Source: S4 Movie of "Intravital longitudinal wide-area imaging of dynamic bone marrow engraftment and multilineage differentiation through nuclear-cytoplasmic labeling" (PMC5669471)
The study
The authors give wild-type C57BL/6 mice a sub-lethal 6 Gy irradiation, inject c-kit+ bone marrow cells from H2B-GFP/β-actin-DsRed double-transgenic donor mice into the blood, and image the skull (calvarial) bone marrow of the living, anaesthetised recipients with a video-rate laser-scanning confocal microscope over the following days.

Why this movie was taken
It is a magnified crop from time-lapse imaging of the marrow over 5 hours, 3 days after transplantation, made to follow single donor cells and their nuclei. H2B-GFP (green) marks donor cell nuclei and chromatin; DsRed (red in the paper's description, pink to magenta in these frames) fills the cytoplasm and nucleus of donor cells; blue is the vessel label, anti-CD31 antibody with Alexa Fluor 647. GFP brightness varies between cells. Single panel, 6 frames, 6 min apart; the printed clock (hours:minutes) runs from 03:24 to 03:54. Scale bar 10 µm.

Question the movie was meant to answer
What do individual transplanted cells and their nuclei do over about half an hour in the marrow of a living recipient?

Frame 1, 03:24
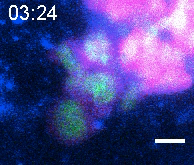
Three days after transplant, donor blood-forming cells have settled in the irradiated marrow and lie in a tight cluster. From other work, 6 Gy kills most dividing host progenitors, and injected c-kit+ stem and progenitor cells leave the blood through marrow sinusoids, guided by CXCL12 and held by integrins, then divide in the emptied space; in another mouse skull-marrow transplant, donor clusters grew between days 1 and 4 (PMC5343427). The cluster could therefore be a young clone, though separate cells that gathered here would look the same.

H2B-GFP is built into nucleosomes, so it reports chromatin: broad and smooth in interphase, compact in mitosis, fragmented in apoptosis. DsRed shows the cell body, so the movie can test whether cells divide, die, change shape or move.

At present most distinct nuclei look interphase, with no clear mitotic plate or fragments. The cell at the cluster's outer end has a large oval nucleus, roughly 10 by 13 µm, within a thin rim of weak DsRed, as expected of an immature blast-like cell. A rounded nucleus near the top of the cluster is brighter and patchy, with a dense knot at one margin, so its stage is less certain; extra DsRed overlies it, perhaps from another cell. A narrow, elongated nucleus at the cluster's edge, beside a CD31-positive spot, may belong to a deformed, migrating cell, or one seen edge-on. Neighbours with intense DsRed merge into a mass whose borders cannot be resolved. The vessel-label signal rises with DsRed inside and around donor cells, so label overlap may account for much of it there, and no clear vessel wall is outlined. Whether the cells lie inside or outside a vessel remains open.

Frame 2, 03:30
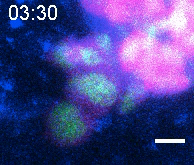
A donor nucleus near the top of the cluster has been remodelled within six minutes. Where one rounded, bright H2B-GFP nucleus about 8-9 µm across lay, there are now two compact chromatin bodies, the lower roughly 5 by 7 µm and the upper smaller, about 7 µm apart. Anaphase could separate chromatin this fast, but no clear metaphase plate was seen, so division is only one candidate, though the leading one. A lobed or squeezed nucleus in a crawling cell, a second nucleus moving into focus, or early apoptotic fragmentation would also fit. Daughter nuclei should stay apart and re-expand; lobes could rejoin. The extra DsRed that overlay the rounded nucleus now lies between the lower body and the narrow nucleus at the cluster's edge, so it probably belongs to another, DsRed-rich cell that is moving or shifting through focus.

The narrow nucleus now looks shorter. It may be deforming or turning, but its inner end earlier met a dimmer neighbouring nucleus, so part of its former length may have been overlap. Below it, the central nucleus now reads as a smooth oval of about 10 by 15 µm, either stretched or overlapping a neighbour. The outer blast-like cell keeps its interphase chromatin and shifts only 1-2 µm, so the larger changes are local to particular cells.

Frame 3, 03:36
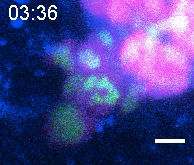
The central donor cell has reorganised its chromatin within six minutes, probably by entering mitosis. Its smooth H2B-GFP has become a clumpy, incomplete ring about 12 by 10 µm with a dim centre; the clumps are only slightly brighter than the earlier nucleus, so the change is mainly one of arrangement. In other dividing cells, condensing chromosomes often form such a ring around the spindle in prometaphase (PMC5832872), or when a plate is seen end-on. Maturing granulocytes can also have ring-shaped nuclei (PMC1310526), so a focus shift could mimic this; a true mitosis should soon form a plate or split. A dimmer nucleus now stands apart beside the ring, so the earlier 10 by 15 µm oval was probably two overlapping nuclei, not one stretched nucleus.

The two compact bodies have not rejoined. They now lie about 8-9 µm apart, elongated roughly parallel to each other and across the line joining them, which favours late anaphase or telophase, although their unequal size leaves room for doubt. The DsRed-rich cytoplasm beside the lower body has gone, having retracted or left focus. The outer blast-like cell stays in interphase.

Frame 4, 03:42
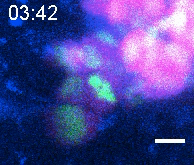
The central donor cell is now in metaphase. Within six minutes its clumpy H2B-GFP ring has become a dense, much brighter bar about 12 µm long and 4-5 µm thick, as expected of chromosomes aligned at the spindle equator and seen side-on. The bar matches the ring's diameter, so the ring was probably prometaphase chromosomes, or a plate seen tilted that has since turned; a ring-shaped myeloid nucleus is now unlikely. Microtubules pulling on paired kinetochores would hold this alignment until the spindle checkpoint is satisfied. Sister chromatids should then separate across the bar, toward the outer blast-like cell and the DsRed-rich mass.

The two earlier chromatin bodies remain separate, about 9 µm apart, and the upper stays narrow. The lower looks slightly broader and dimmer, which could be telophase decondensation, but DsRed-rich cytoplasm has returned against its flank and a cell overlapping it there would have the same effect. That DsRed-rich cell, which seemed to disappear six minutes ago, is probably moving or shifting through focus. The outer cell remains in interphase.

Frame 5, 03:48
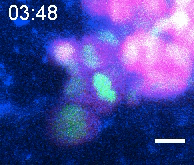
The central donor cell is still holding its chromosomes together, with no separated chromatid sets six minutes after the metaphase plate appeared. Its H2B-GFP bar remains about 12 µm long but has turned by roughly 10-15° and broadened to 5-6 µm, mainly at the end nearer the two earlier bodies. Spindle rotation or tilt could explain this, as could the first parting of sister chromatids; only two separating masses would show anaphase. Metaphase commonly lasts many minutes in mammalian cells, while the checkpoint restrains the APC/C, so this is not evidence of arrest.

The DsRed-rich cell beside the lower body has probably crawled outward: its bright, rounded body is now about 4 µm farther away and lies over the narrow nucleus at the cluster's edge. The H2B-GFP extending from beneath it follows the narrow nucleus's earlier position, so it probably belongs to that second cell and is not the crawling cell's trailing nucleus. A focus shift could contribute to the change.

The lower body of the earlier pair is narrow and clear of the DsRed-rich cell. The pair stays about 9 µm apart, which fits separate daughter nuclei better than lobes of one nucleus, but their sisterhood is unproven. The outer cell remains in interphase.

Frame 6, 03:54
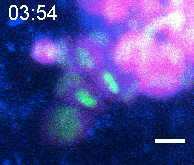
The central donor cell has entered anaphase and segregated its chromosomes. Its single H2B-GFP plate is now two compact, roughly equal bars, each about 8 µm long and 3-4 µm thick, with centres almost 10 µm apart along the predicted axis. As is known from other cells, APC/C activation lets separase cleave cohesin (PMC3969274), then shortening kinetochore fibres and spindle elongation part the sisters. Here that took at most about six minutes, after a metaphase of at least six; no chromatin bridge is visible. A cleavage furrow cannot be made out in the weak DsRed, so cytokinesis is unproven.

The earlier pair stays 8-9 µm apart, and its upper body is now dimmer and less elongated, through decondensation or a small focus change. This known anaphase has similar spacing and geometry, which makes a just-completed division more plausible for that pair.

The DsRed-rich cell moved another 4 µm outward beyond the roughly 2 µm shift shared by its neighbours, supporting active crawling. The narrow nucleus it had covered is exposed again behind it, still in place beside its neighbours, so these are most likely two cells that overlapped and are now parting. The outer cell remains in interphase.

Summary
After irradiation empties the marrow, transplanted c-kit+ cells are known from other work to home there and divide, rebuilding blood production. Here, three days after transplant, one central donor cell goes through most of mitosis. Its H2B-GFP chromatin is smooth at 03:24-03:30, a clumpy ring at 03:36 (prometaphase, as the next frame supports), a metaphase plate at 03:42 and still unseparated at 03:48. By 03:54 two equal chromatin sets lie almost 10 µm apart in anaphase. Spindle attachment, checkpoint release and cohesin cleavage, known from other cells, explain this sequence. Smooth chromatin to anaphase took at most about 24 minutes.

Nearby, one rounded nucleus was replaced by two compact bodies between 03:24 and 03:30. They stayed 8-9 µm apart to the end, so this was very probably a division too. A DsRed-rich cell, seen intermittently before, moved outward from 03:42 to 03:54, probably by crawling, and passed over a narrow nucleus that stayed behind. The outer blast-like cell stayed in interphase, so neighbours in the same cluster behave differently.

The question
The movie answers the question partly. It shows clearly that a transplanted cell can divide in living marrow: the frames at 03:42, 03:48 and 03:54 show its plate and then its separated chromosomes, and 03:36 shows the probable prometaphase. A second division is very likely from 03:24 and 03:30, although no clear plate was caught. The study's wider movie of this field marks both events as proliferation and shows both pairs of nuclei still apart about half an hour later. Migration is supported by 03:42-03:54, although movement through focus remains possible. This crop does not show cytokinesis, completed daughter cells, or cell identity and fate. Nor does it resolve whether these cells lie inside or outside a vessel, partly because the vessel-label signal overlaps DsRed. One small cluster cannot give a division rate.

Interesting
1. Two neighbours separated chromatin about 24 minutes apart (one proven, one very probable), along projected axes within roughly 20°. They could be sister cells still in step, or share local cues. Confidence is low, since chance could explain this. Multicolour clonal labelling with three-dimensional tracking of many divisions would test it.

2. The dividing and blast-like cells have weak DsRed and distinct H2B-GFP nuclei, whereas the neighbouring mass has intense DsRed and few distinct nuclei. Different lineages or maturity might regulate the transgenes differently. The contrast is clear, but its meaning is uncertain because saturation or spectral overlap could hide nuclei. Lower-gain imaging and sorting by DsRed level, with c-kit and lineage staining, would test it.

3. The DsRed-rich cell moves past the narrow nucleus at the cluster's edge at about 4 µm in six minutes relative to it, while its weak-DsRed neighbours mostly hold their places. The wider movie supports two separate cells: the DsRed-rich body is gone by 04:06 and the narrow nucleus remains. The motile cell could be a more mature type passing through the cluster, or a progenitor leaving it. Confidence is moderate for two cells and low for their identity. Faster z-stacks with a membrane label and lineage markers would separate these, and blocking CXCR4 or integrins would test guidance.

